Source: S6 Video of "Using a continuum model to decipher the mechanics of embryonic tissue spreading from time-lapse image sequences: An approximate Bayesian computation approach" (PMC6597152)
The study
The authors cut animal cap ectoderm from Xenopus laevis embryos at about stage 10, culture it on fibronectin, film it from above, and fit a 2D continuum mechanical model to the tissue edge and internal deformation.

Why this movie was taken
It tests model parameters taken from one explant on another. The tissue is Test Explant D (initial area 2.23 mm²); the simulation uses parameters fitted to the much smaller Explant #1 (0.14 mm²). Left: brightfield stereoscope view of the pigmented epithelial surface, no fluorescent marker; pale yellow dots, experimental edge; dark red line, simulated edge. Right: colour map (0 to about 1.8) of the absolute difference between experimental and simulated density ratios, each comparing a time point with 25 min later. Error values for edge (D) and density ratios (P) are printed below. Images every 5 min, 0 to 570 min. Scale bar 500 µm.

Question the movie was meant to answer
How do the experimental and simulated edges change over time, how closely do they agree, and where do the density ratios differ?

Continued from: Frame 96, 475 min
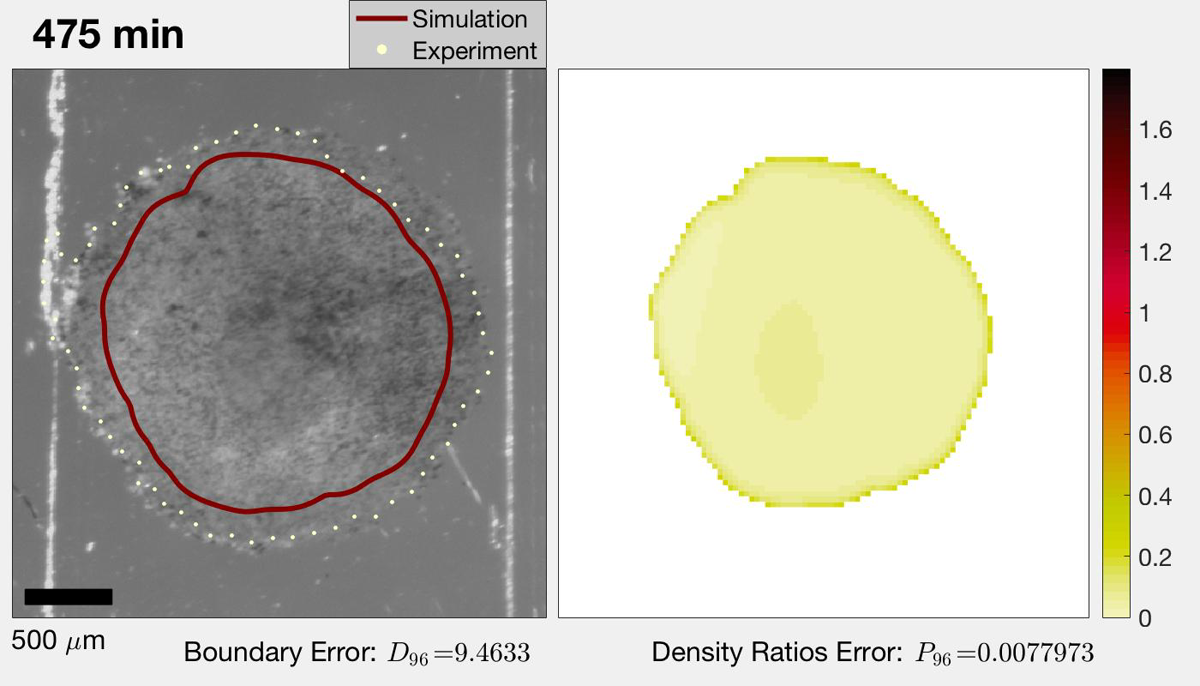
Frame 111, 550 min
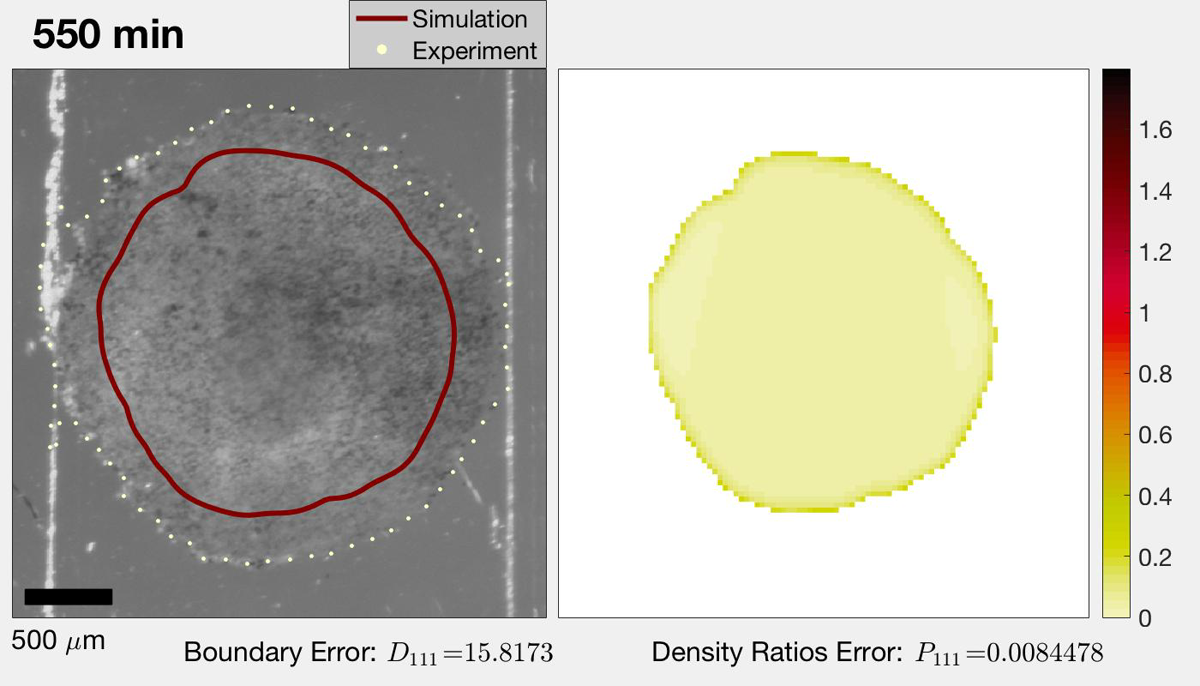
The explant keeps spreading at a steady pace, its diameter growing from about 2.3-2.4 to 2.6 mm. Pigment marks inside the sheet move apart at about 4.2-4.6% in area per 25 min throughout, now at nearly equal rates on both sides, against about 1.4% in the simulation. The traced edge, however, barely moves until 500 min, then catches up in steps, most sharply by 510 min. Its average of about 1.4-1.6 µm/min on the upper, lower and opposite flanks is therefore partly retracing, because it now includes speckled tissue it had missed, and on the opposite flank it snaps toward a second scratch ahead of the tissue.

Edge error rises from 9.46 to 15.8. Points caught on both scratches inflate it, but visible tissue all round still leads the model. The sheet is probably sustaining traction while its resistance falls as it thins.

Pigment shows no tears, and its darkest central patch looks more diffuse, consistent with thinning. The oval of density mismatch stretches into a band reaching the upper margin at 510 min, shrinks, and is gone by 550 min. The same sequence appears with other model parameters (S5 Video), so it follows a brief change in measured deformation, perhaps at the same moment as the retraced edge. P rises only to 0.0084, still leaving the outer ring unscored.

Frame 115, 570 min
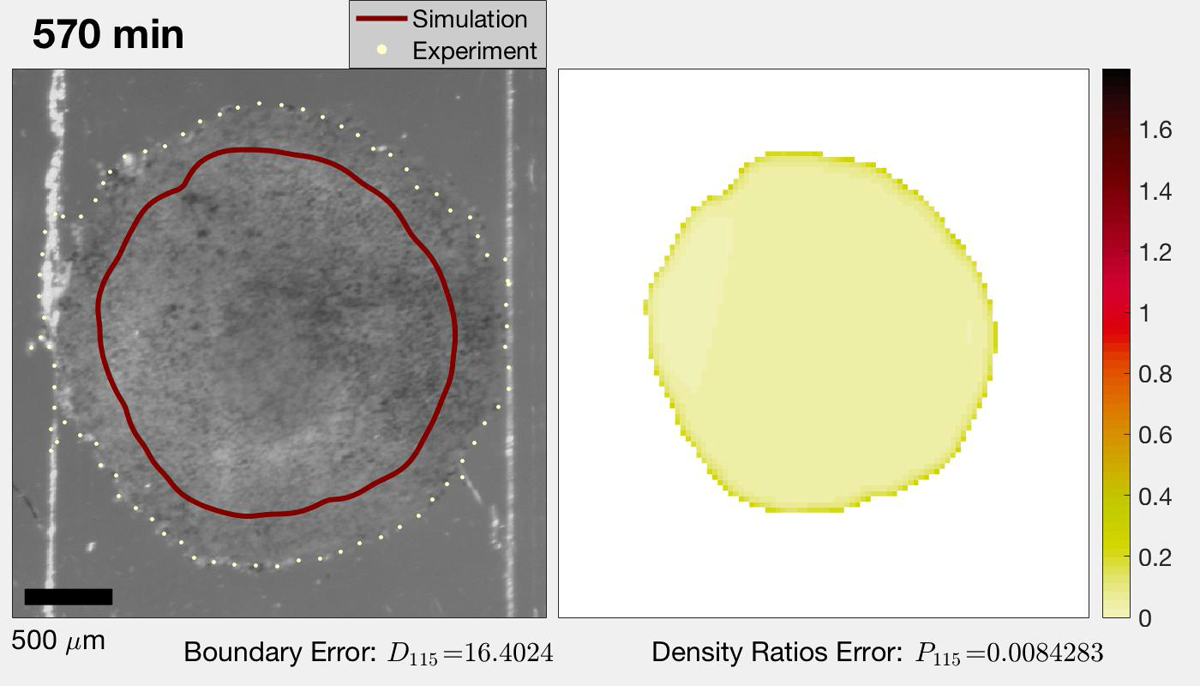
The explant is still spreading as the movie ends. Its vertical diameter grows by about 0.03 mm to 2.65 mm, with the upper and lower margins advancing roughly 0.7-1 µm/min against about 0.3 for the simulation. This is slower than the previous traced average, supporting retracing as part of the earlier steps. Edge error reaches 16.56, then slips to 16.40, partly reflecting tracing: points follow both scratches, and some sit on debris beyond the one at the pale flank. Tissue has reached the scratch on that side and lies close against the other.

Pigment remains continuous, so the sheet probably keeps its junctions while thinning. The traced tissue now covers about 5.4 mm², nearly 2.5 times its starting area, and pigment marks well inside it have spread to about 2.3 times, so the whole sheet has stretched rather than only its margin; the simulated tissue reaches only about 1.5 times. The small explant's parameters therefore do not predict this larger explant's late spreading, though whether size or explant-to-explant variation is responsible remains open.

P stays near 0.0084 and a low-mismatch patch persists near the pale flank. An area-strain deficit averaging about 2% per 25 min, and lately nearer 3%, produces this edge gap while remaining pale on the map.

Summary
The explant is a layered ectodermal sheet: pigmented epithelium over loosely connected deep cells, layers that thin and spread by epiboly in the embryo (PMC4865533). From other work, deep cells grip fibronectin through integrins, marginal cells pull outward with lamellipodia, and junctions hold the sheet together while stiffness and adhesion resist. None of these molecules or protrusions is resolved here.

From 0 to 145 min the disc spreads slowly, from about 1.7 to 1.9 mm across, led by its pale flank, and its notches fill in. By 265 min most of the margin advances, at about 0.6-0.7 µm/min. Stretching of the sheet, read from its pigment marks, then quickens from about 3% in area per 25 min (150 min) to about 4.5% (350 min) and holds near 4-4.5%. The traced edge's jumps at 300-305 and 500-510 min are not bursts of motility. At 570 min the tissue is about 2.6 mm across and covers nearly 2.5 times its starting area; its interior has expanded about 2.3-fold without visible tears, so the whole sheet stretches cohesively. Marginal traction probably persists while resistance falls, but the movie measures neither force.

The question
The movie answers clearly for the edges, partly for density. Both edges start together (0 min). The simulation leads around most of the perimeter at 20 min, then lags: visibly at 220 and 270 min, widely at 475, and all round at 570. After an early burst (about 0.6 µm/min over 75 min) the simulated edge settles near 0.3, reaching only 1.5 times the starting area and keeping its notches. D rises from 0.19 to 16.4. Tracing on two scratches inflates it and untraced fringe tissue lowers it, but the same outlines give only 8.4 with another parameter set (S5 Video), so the parameters matter most.

Density ratios differ mainly in a thin rim. Inside, mismatch appears first beside the pale flank (160 min) and reaches the whole sheet by 250 min; later it is often lowest near that flank. P goes only from 0.0066 to 0.0084, yet the real sheet finally stretches about three times as fast as the model. The 25-min comparison hides this accumulated error, and tissue outside the outlines' overlap is unscored.

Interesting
1. Stretching quickens between about 150 and 350 min, then holds steady. Falling tissue resistance, maturing adhesion or developmental timing could each explain it. I am fairly sure of the change, unsure of the cause. Traction-force microscopy with stiffness measurements over time, on explants cut at different stages, could separate these.

2. Stretching switches sides: near 100 min the pale side expands about 5% per 25 min against 2% opposite; near 300-350 min it is about 3% against 5-6%. A thin, deep-cell-rich margin may attach sooner, and the thicker side later. The switch starts long before tissue reaches the scratch, so obstruction there cannot begin it. Confidence is good for the switch, low for the cause. Label deep cells and fibronectin, and map traction and thickness.

3. Real notches fill while simulated ones persist (by 145 min onward). This could reflect edge tension, perhaps an actomyosin cable, or cells crawling into gaps. I am confident of the filling, unsure of the mechanism. Image actin and myosin at cut notches, then laser-ablate the edge or inhibit myosin or Rac.

